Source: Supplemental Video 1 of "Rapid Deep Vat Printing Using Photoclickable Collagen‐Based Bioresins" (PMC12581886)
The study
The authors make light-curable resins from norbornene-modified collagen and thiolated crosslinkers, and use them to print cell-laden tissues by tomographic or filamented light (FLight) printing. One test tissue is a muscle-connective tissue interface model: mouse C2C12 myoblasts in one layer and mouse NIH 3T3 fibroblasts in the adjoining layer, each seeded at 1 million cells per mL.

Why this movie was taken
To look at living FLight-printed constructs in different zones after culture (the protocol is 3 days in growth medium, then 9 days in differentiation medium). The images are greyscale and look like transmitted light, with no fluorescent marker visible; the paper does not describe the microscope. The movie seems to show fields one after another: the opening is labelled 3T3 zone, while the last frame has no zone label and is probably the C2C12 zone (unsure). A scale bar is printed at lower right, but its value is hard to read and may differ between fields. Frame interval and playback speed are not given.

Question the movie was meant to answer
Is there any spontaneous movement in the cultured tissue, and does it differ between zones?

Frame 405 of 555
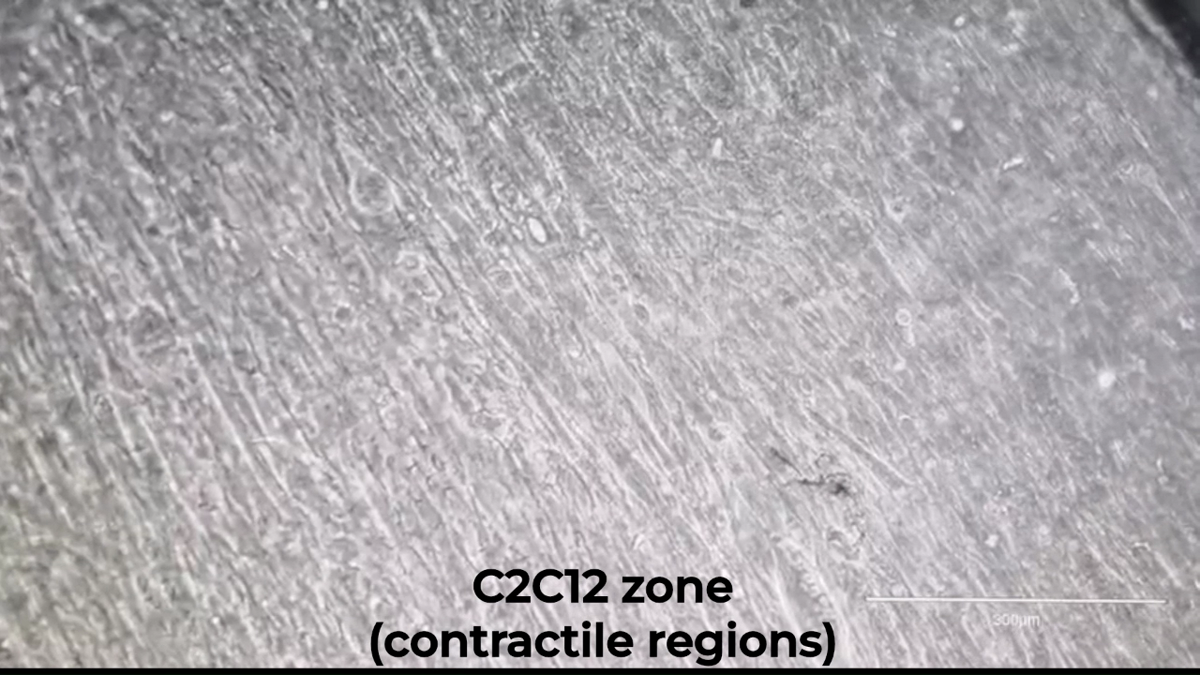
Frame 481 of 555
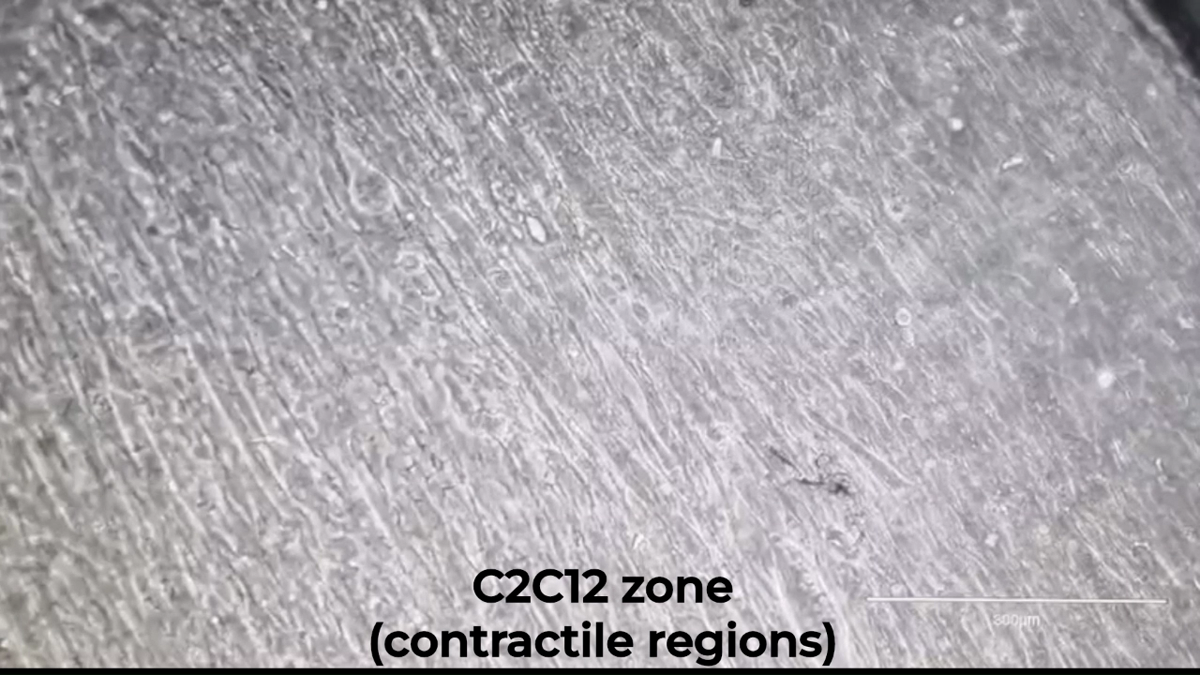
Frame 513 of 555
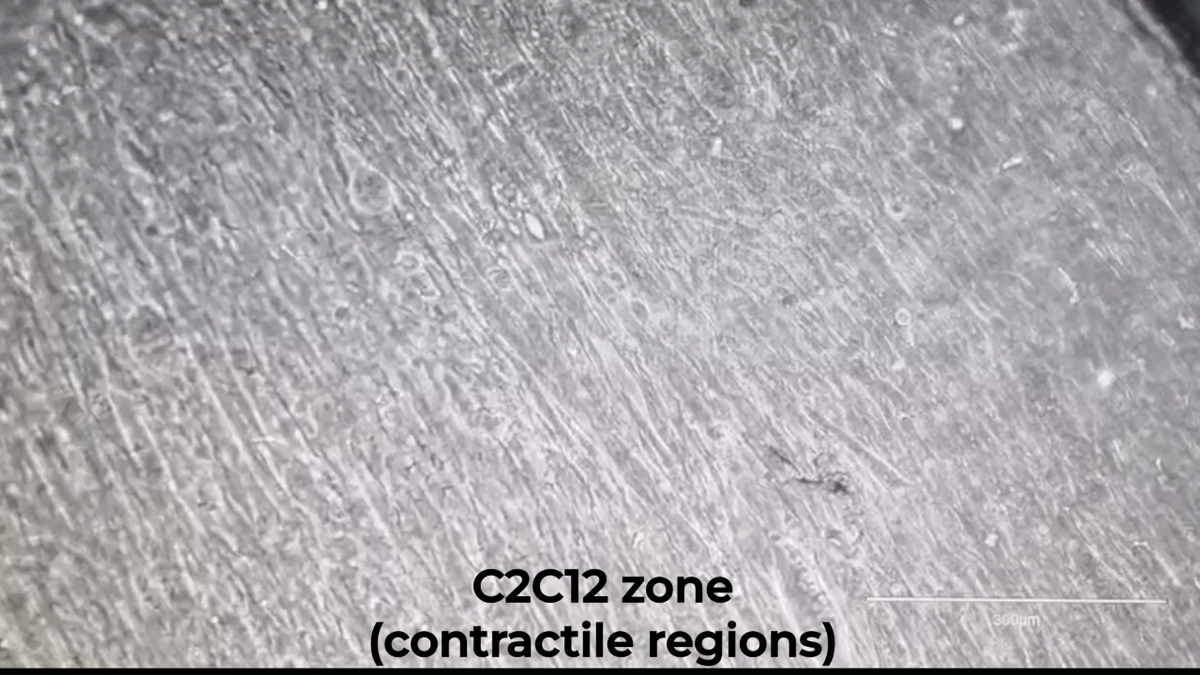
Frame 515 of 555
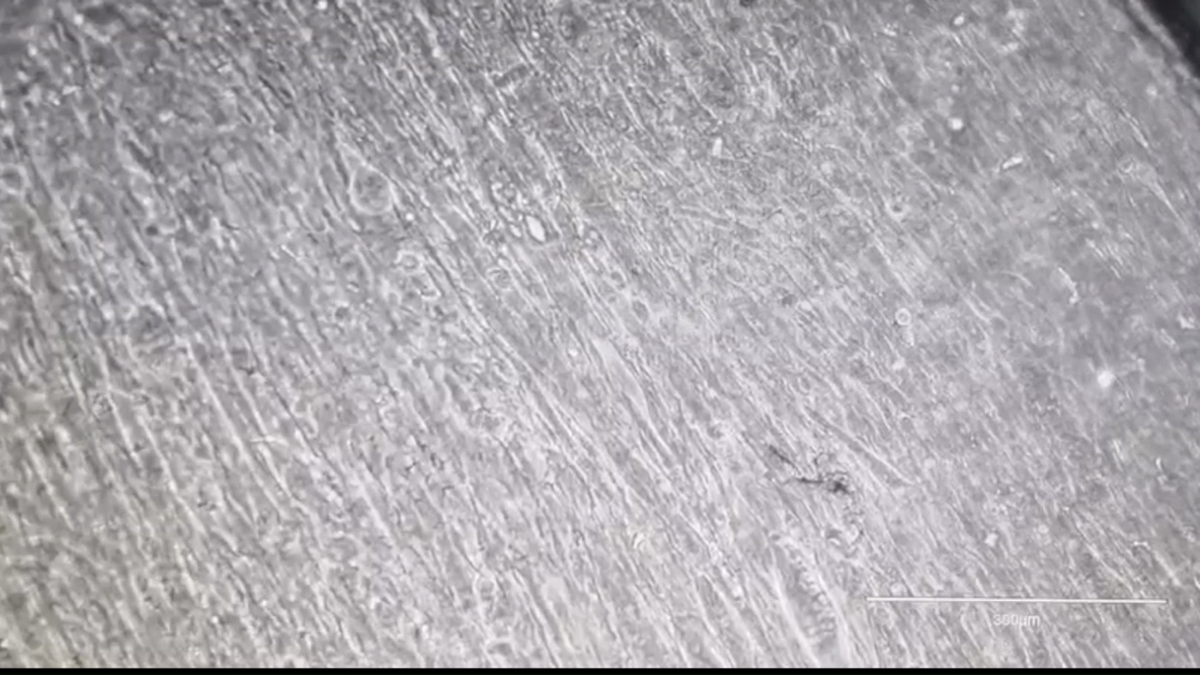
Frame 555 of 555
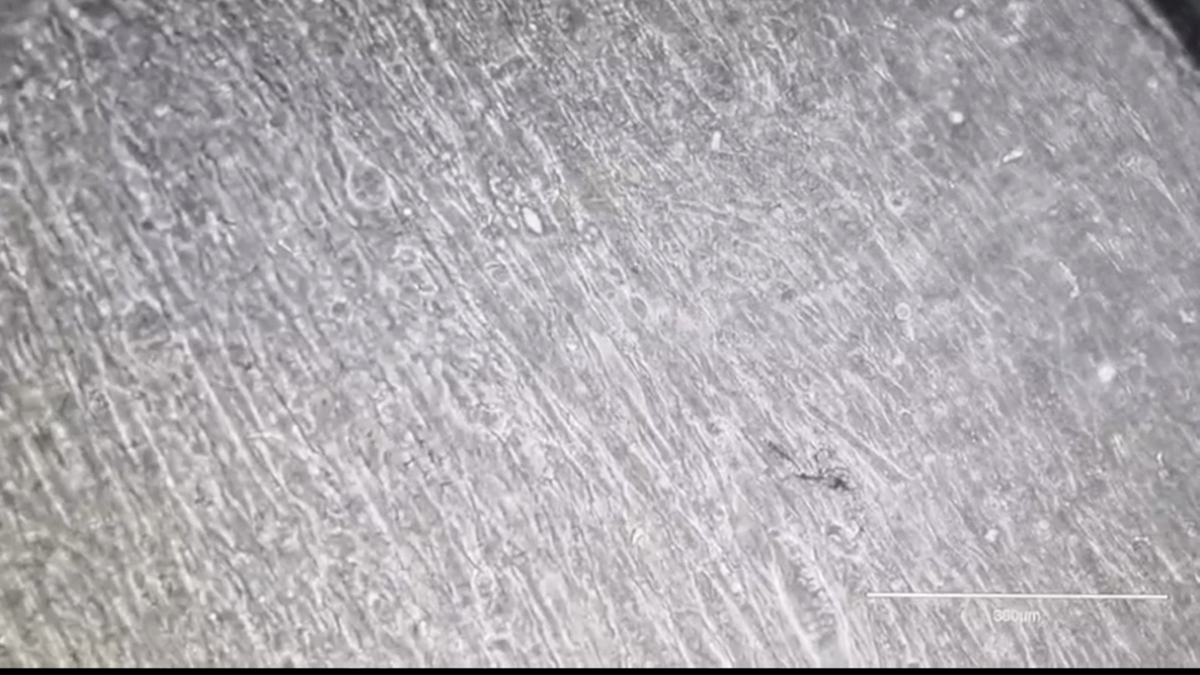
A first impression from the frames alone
The two bands may settle into a repeating 3:2 beat pattern, rather than being fully independent. The notes place the late pulses of the first band at about 484, 499, 515, 531 and 548, and of the second at about 483, 492, 502, 513, 523, 534 and 546. Read together, the bands nearly coincide at 483/484, 513/515 and 546/548, once every two beats of the first and three of the second. The first band's intermediate beat falls at about 0.7 of the second band's cycle both times (499 between 492 and 502; 531 between 523 and 534). Both repeats also lengthen together, from about 30-31 to 33 frames. The notes and summary read this as separate rhythms. Two uncoupled oscillators with periods near 16 and 11 frames would also look like this for a while, so two repeats cannot prove locking. Weak coupling through the shared gel or shared extracellular ions is a guess, but if real it would mean myotubes can entrain each other without fusing or beating in unison.

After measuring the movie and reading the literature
Two muscle bands: 3:2 beat locking unproven
Two neighbouring bands of lab-grown muscle twitch at rates close to 3 to 2 for the last 63 frames of one clip, but that covers only two repeats, and two unconnected bands could look the same.

No test that could decide this can be run on the clip: it holds one pair of bands, two repeats of the pattern, and no perturbation. What follows is a judgement on 7 beats of one band and 5 of the other.

Two neighbouring bands in the muscle zone twitch. Local displacement in every frame shows two separate motion maps, each band pulling towards its own node. All 12 beats the first reader listed are real, to within about 2.5 frames, and the bands nearly coincide three times, near frames 482, 513 and 545.

The longer history weakens the word 'settle'. The long band (R) beat nine times in frames 262-392 while the other (L) was silent. L then started near 407 and sped up, its interval falling from about 29 to about 9-12 frames. The ratio of the two periods slid from 0.57 through 1.2 to a late, variable 1.4-1.8, without a pause at 1:1. The 3:2 label is an average over the last 63 frames.

From frame 482 the periods are 10.37 +-0.20 and 15.84 +-0.17 frames. Unlinked clocks at these periods reach the observed 3:2 coherence in 15-84% of simulations, depending on jitter. A bootstrap of that window gives p of 0.07-0.14 across six ways of timing the onsets, and 0.10-0.18 over all the beats.

Several results go the other way. Adding the beats at 467 and 470 gives 0.02-0.07. The exact coincidence pattern arises in 2.7% of random runs, though 31% once the bands begin together. My model of three-frame timing made the coherence rarer, 2-3%. R was steadier late than when L was silent (p 0.07, n=4). L's phase in R's cycle groups in three across 11 beats (p 0.03-0.04), but a hold-out on 4 early beats gave p 0.08, with 2 of 4 fitting well. The ratio and window were chosen after looking.

The video itself limits precision: one frame in six is nearly a repeat, and 12 of 17 upstrokes fall on one phase of a three-frame grid. Each band's twitch comes with slight motion in the other's territory, so a mechanical path is plausible; pacing through it is untested.

The paper says only that the C2C12 zone contracts, and hopes for synchrony later. Figures 6 and 7 and the supplement contain no beat data. Separate rhythms that later join are known in cultured myotubes (PMC6190753). I judge independent rhythms passing near 3:2 most likely, about 70%, with weak coupling at about 20%.

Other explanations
1. Weak coupling with brief 3:2 locking or phase nudging (about 20%). For: items (a)-(d) above; across all 11 L beats, phase in R's cycle falls in three groups (0.17-0.33, 0.50-0.59, 0.93-0.98), third harmonic 0.615, p=0.029-0.044 allowing four harmonics. The motion of each band is accompanied by 0.1-0.8 px motion in the other's territory, so a mechanical path is plausible. Against: a hold-out test, phases set by the 7 late beats and tried on the 4 early ones, gave p=0.08 (2 of 4 fit well); the onset grid is 3 frames; no pause at 1:1; no visible change of R's mean interval outside its earlier range.
2. Video coding as the main cause of the apparent agreement (about 10%): repeated frames and a 3-frame step blur lags of 1-3 frames. For: 12 of 17 rises on one residue, and R's rises at 467 and 497 fall on the file's 30-frame jumps. Against: the two bands have different maps and beats, and my snapping model lowered coherence rather than raising it, so an artefact origin of the ratio is not supported. It remains a limit on precision.
3. One branched myotube or one shared pacemaker driving both: against, 9 R beats without L.
4. Stage or focus motion as the source of the beats: rejected; global shift was removed and motion is opposite on the two sides of each node.

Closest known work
Nearest: PMC6190753 (opened). Primary mouse myotubes on an electrode array; electrodes spike somewhat randomly relative to one another early and are synchronised by 31 days (all 9 cultures). Same: separate rhythms in one muscle culture. Differs: electrical, 2D, and no n:m ratio in the passages read.
PMC5095645 (opened): rat myotubes; subthreshold electrical spread between neighbours proposed, and electrical independence described. Same: independent units with a possible weak link. Differs: 2D, no beat ratio.
PMC7411013 (opened): C2C12 on soft gelatin contract from about day 10; concertedness noted, not analysed.
PMC5797104 (opened): heart-cell theory; cites pacing across about 100 um of gel, needing about 15 min. Differs: cardiac, slower to set in.
PMC8313529 (opened): heart spheroids beat in synchrony through a mechanical link.
Left as new: only the unproven possibility of 3:2 timing between two skeletal bands.

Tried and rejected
Unsupervised component analysis mixed the bands. The 3T3-labelled field at 192-226 was too unstable (encoding change near 198, drift) to serve as a no-beat control. A script failed on syntax and was rerun. L intervals starting beside an R beat were short (9.1, 9.2), but n=2. Dropping repeated frames did not settle the question. Reading frames 511-518 by eye added no precision.

